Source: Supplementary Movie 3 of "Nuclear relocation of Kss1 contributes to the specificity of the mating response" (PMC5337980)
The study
The author tags the MAP kinase Kss1 with a fluorescent protein in living budding yeast, adds mating pheromone, and measures how Kss1 is divided between nucleus and cytoplasm in normal cells and in mutants of the mating pathway.

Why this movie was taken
It shows one of the pathway mutants, ste11∆, which lacks the MAP kinase kinase kinase Ste11. Three panels show the same field: brightfield (left, grey), a CFP-tagged histone that marks nuclei (middle, cyan), and Kss1 tagged with the YFP variant mCitrine (right, yellow; display range 100-400). The cells sit on the bottom of a coated well at 30 °C and are imaged by widefield fluorescence with a 40X objective. The printed clock runs from -3 to +14 min over 18 frames, so about 1 min per frame. Pheromone (α-factor, 1 µM final) is added at time 0. No scale bar is visible in the frames supplied.

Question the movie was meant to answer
In cells without Ste11, where is Kss1 before and after pheromone is added, and does its distribution change or stay the same?

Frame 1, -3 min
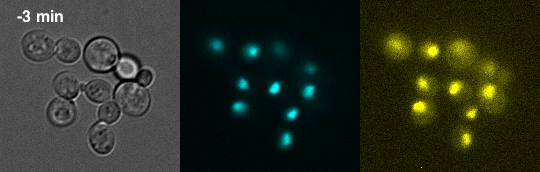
These are budding yeast whose mating pathway has been cut in the middle. Normally, α-factor binds the receptor Ste2 and frees Gβγ, which brings the scaffold Ste5 to the membrane. There Ste20 switches on Ste11, Ste11 phosphorylates Ste7, and Ste7 activates the MAP kinases Fus3 and Kss1. Other work shows that inactive Kss1 binds the transcription factor Ste12 and its Dig repressors, which could hold much of it in the nucleus. Without Ste11, pheromone can still be sensed at the surface, but the signal should not reach Ste7 or Kss1. The experiment therefore asks whether Kss1's location depends on that relay.

Three minutes before pheromone, Kss1 is already concentrated in the nucleus: in most cells its mCitrine peak coincides with the histone-marked nucleus, above a weaker cytoplasmic signal. Resting nuclear enrichment therefore does not require Ste11. A few cells, including large ones in the upper part of the cluster, look more diffuse, but their histone signal is also faint or blurred, so their nuclei probably lie out of focus and they say little about partitioning. The cells are round to oval, some with a smaller cell or bud attached, and none has a mating projection, as expected before stimulation.

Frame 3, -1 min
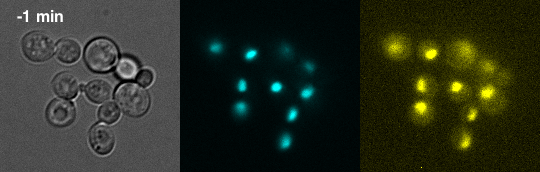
Kss1 holds a steady nuclear enrichment over these last two minutes before pheromone. In the cells with well-focused nuclei, the mCitrine peak still overlaps the histone mark and stays above the cytoplasm, with no consistent loss or gain. Individual nuclei shift, turn or blur slightly from minute to minute, and the Kss1 peak follows them, as in the cell at the lower left of the cluster. These small changes therefore reflect nuclear movement and focus, not Kss1 moving between compartments, and they set the level of fluctuation that any response to α-factor must exceed.

A stable ratio does not mean that Kss1 molecules are fixed in place. They probably exchange across nuclear pores, with import and nuclear binding, perhaps to Ste12 and the Dig proteins, balancing export; the movie cannot measure that turnover. The cells with faint histone signal remain uninformative.

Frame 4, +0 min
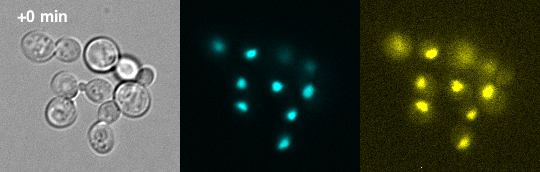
The cells meet α-factor at about this moment, and Kss1 has not yet moved. In every cell with a well-focused nucleus, the mCitrine peak still sits on the histone mark, above a weaker cytoplasmic signal. In the cell at the lower left of the cluster, the histone and Kss1 signals tighten together into a smaller spot. A shared change like this points to focus or nuclear turning, not import of Kss1. The overall brightening in brightfield, probably from adding liquid to the well, says nothing about the cells.

At 1 µM, far above the nanomolar affinity of Ste2 known from other work, pheromone should occupy most receptors and free Gβγ within seconds of reaching the cells. These early steps do not need Ste11, but they are invisible here. MAP kinase activation in normal cells takes up to a few minutes, so this frame is best read as the last baseline point, not yet as evidence that the mutant fails to respond.

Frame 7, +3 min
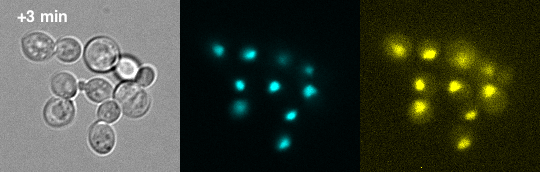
Kss1 stays in the nucleus through the first three minutes of pheromone, just when normal cells lose much of it. In this study's companion movie of wild-type cells, the nucleus-to-cytoplasm ratio falls from about 5 to 3 by +2 min. Here the Kss1 peak still coincides with the histone in every well-focused nucleus, and the ratio does not fall. Two cells change in opposite directions: the lower-left nucleus blurs in histone while its Kss1 stays bright, and the upper-left one sharpens in both markers. These nuclei are probably moving through the focal plane, not gaining or losing Kss1. The sharpening also reveals a Kss1 peak in a cell that had looked diffuse, supporting the earlier focus explanation.

An activity sensor for these kinases also leaves the nucleus within minutes of 1 µM α-factor in normal cells, but not in ste11∆ cells [PMC4521377]. Ste7 therefore probably remains inactive here, leaving Kss1 bound to Ste12 and Dig. About half the nuclei sit at the display limit, which hides small losses. A wild-type loss would still show, because a nucleus equally clipped in that movie visibly dims. A slower response remains possible.

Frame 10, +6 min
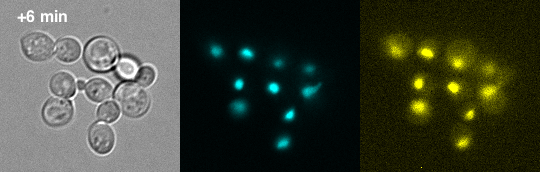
Kss1 remains nuclear six minutes into pheromone, while one cell appears to begin dividing its nucleus. In the large cell at the right of the cluster, the histone signal was compact until a minute ago. It now tapers into a thin extension pointing toward the small neighbouring cell, probably its bud. This fits early anaphase, when the spindle pulls chromosomes through the bud neck. Kss1 in that cell becomes dimmer and broader as the histone does, so the drop probably reflects the nucleus stretching or leaving focus, not pheromone-driven export. Whether Kss1 enters the extension is unclear.

Entering anaphase does not by itself show pheromone insensitivity: normal cells arrest in G1, and those already past Start finish the cycle first. Growth goes on elsewhere too. The small bud between two neighbouring cells is enlarging, and the large cell at the outer end of the upper row has drawn its rounded free end into a slight point, an early bud site or, less likely here, a mating projection. Kss1 keeps its peak on the histone in the other cells, and the large upper cell gains a clearer peak as its histone sharpens. Normal cells usually have active MAP kinase by now, so this stability strengthens the case that the relay is broken at Ste11.

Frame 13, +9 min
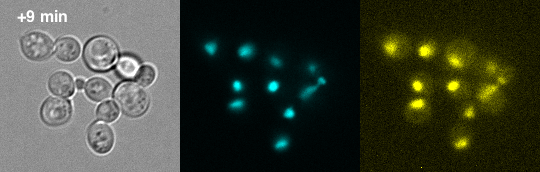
Kss1 travels with the dividing nucleus, and elsewhere it stays nuclear nine minutes into pheromone. In the large cell at the right of the cluster, the histone extension now ends in a distinct knob inside the bud, joined by a thin bridge to the mass still in the mother. Kss1 marks both parts, which settles the earlier doubt: it does enter the extension. Budding yeast keeps its nuclear envelope through mitosis, so Kss1 probably stays enclosed as the spindle stretches the nucleus. The knob formed quickly, then advanced little, and most histone is still in the mother, so anaphase is unfinished.

The lower-left nucleus sharpens in both markers, again favouring focus over import. One small cell beside the mother shows weaker Kss1 although its histone stays compact, but it dipped and recovered a minute earlier, so this is not clear export. With no shared loss across cells, a slower Ste11-independent response looks less likely.

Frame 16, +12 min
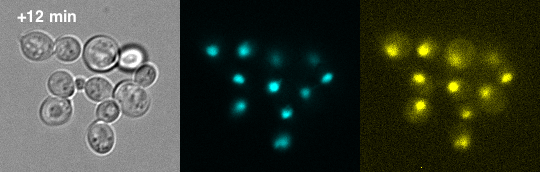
The dividing cell at the right of the cluster has pulled its chromosomes into two well-separated masses, and both nuclei retain Kss1. Most histone was still in the mother at +9 min. One minute later a larger share lay in the bud, and by +12 min two compact masses remain, with only a trace of the bridge. The spindle has probably finished most of its elongation, but the markers cannot show whether the nuclear envelope has been cut. The bud nucleus looks brighter than the mother's in both markers, so this probably reflects focus rather than unequal inheritance of Kss1.

Elsewhere Kss1 remains on the histone after twelve minutes of pheromone. The two upper-right cells become more diffuse, but their histone fades too. The small cell beside the mother brightens and dims again, which argues against sustained export. Persistent nuclear Kss1 fits a signal blocked at Ste11, though it does not directly measure kinase activity.

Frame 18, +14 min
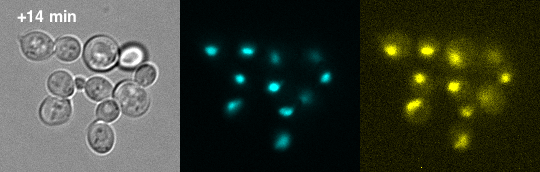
Kss1 ends the movie where it began, concentrated in the nucleus, after 14 minutes of pheromone without Ste11. In the dividing cell, the bridge between the histone masses is no longer visible, consistent with late anaphase or telophase, though nuclear separation remains unproven. The mother's Kss1 spreads and dims, but its histone blurs in step while the bud nucleus keeps a clear Kss1 peak, so the mother nucleus has probably left focus rather than exported Kss1.

Elsewhere, the lower-left nucleus elongates and Kss1 takes the same shape, as expected for a protein held inside it. The small cell beside the mother dips again and partly recovers as its histone spreads and tightens. It remains below its starting level, so nuclear position explains most of the change but a slight loss there cannot be excluded. The large cell at the outer end of the upper row goes the other way: Kss1 and histone both reach their brightest, and its pointed end now carries a small nub, probably an emerging bud.

The simplest explanation is that Kss1 stays inactive and bound to Ste12 and Dig. In the study's wild-type movie Kss1 left the nucleus within about two minutes and remained reduced, so the contrast supports a need for Ste11 in pheromone-driven relocation. This movie alone cannot confirm that these particular cells sensed the pheromone.

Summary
In normal yeast, α-factor signals from its receptor through Ste11 and Ste7 to the MAP kinases Fus3 and Kss1. Without Ste11, that relay should stop before Kss1. From -3 to 0 min, Kss1 was already enriched in well-focused nuclei above a weaker cytoplasmic pool, so resting enrichment does not need Ste11. After pheromone at time 0, it stayed there through +14 min, with a median nucleus-to-cytoplasm ratio of about 6 to 7 throughout. Dips and gains mostly followed histone blurring or sharpening, as expected for nuclei moving through focus. Binding to Ste12 and Dig probably helps retain inactive Kss1: in the companion ste12∆ movie the resting ratio is only about 3. Binding and activity were not measured here.

Meanwhile one budded cell divided its nucleus. Chromosomes extended toward the bud by +6 min, a thin bridge joined the two parts at +9 min, about half the histone had crossed by +11 min, and the bridge was gone by +13 min. Kss1 accompanied both parts. Entry into anaphase is compatible with either failed pheromone arrest or passage through Start before pheromone arrived.

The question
Kss1 is predominantly nuclear before and after pheromone in cells lacking Ste11, and its distribution shows no consistent change. The -3 and 0 min frames set the baseline, and +6, +9 and +14 min show the peak still on the histone in focused nuclei. The mother nucleus at +14 min looks diffuse, but its histone fades too. About half the nuclei are clipped at the display limit, so small losses could escape notice. A normal response would not: in the wild-type movie, shown over the same range, the ratio drops from about 5 to 3 within two minutes of pheromone, while ste5∆ cells, like these, keep theirs. Set beside that control, this movie supports a requirement for Ste11 in relocation. A separate reporter of Fus3 and Kss1 activity likewise fails to respond in ste11∆ cells [PMC4521377]. Still untested are responses after 14 min and whether these particular cells sensed pheromone.

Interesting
1. Kss1 stays nuclear through anaphase. The bud shows only faint, even Kss1 until the nucleus enters it; Kss1 then marks mother mass and bud mass at +9 min and the bud nucleus at +14 min. Budding yeast is a prototype of closed mitosis [PMC12090705], which probably lets both nuclei inherit Kss1 without re-import. I am confident of co-segregation, less so of the mechanism. A nuclear-envelope marker, z-stacks and photobleaching would test it.

2. Bud growth continues. A small bud between two neighbouring cells, present before pheromone, visibly enlarges, and the large cell at the cluster's outer end becomes pointed between about +3 and +6 min and carries a small nub by +14 min. The nub is probably a new bud: a similar one forms in the companion movie of ste12∆ cells, and blocked signalling should not produce a mating projection. Confidence is moderate. Septin and Whi5 markers, with longer imaging beside normal cells, would distinguish budding from projection and test arrest.

3. The small cell beside the dividing mother has weaker nuclear Kss1 than its bright histone would predict, but its cytoplasm is dim too, and its ratio of about 8 is among the highest in the field. It therefore probably contains less Kss1, or is thinner, rather than retaining less in its nucleus. The ratio slips to about 6 at the end as its histone spreads. Confidence is low; z-stack quantification across many cells, with an unclipped display, would help.

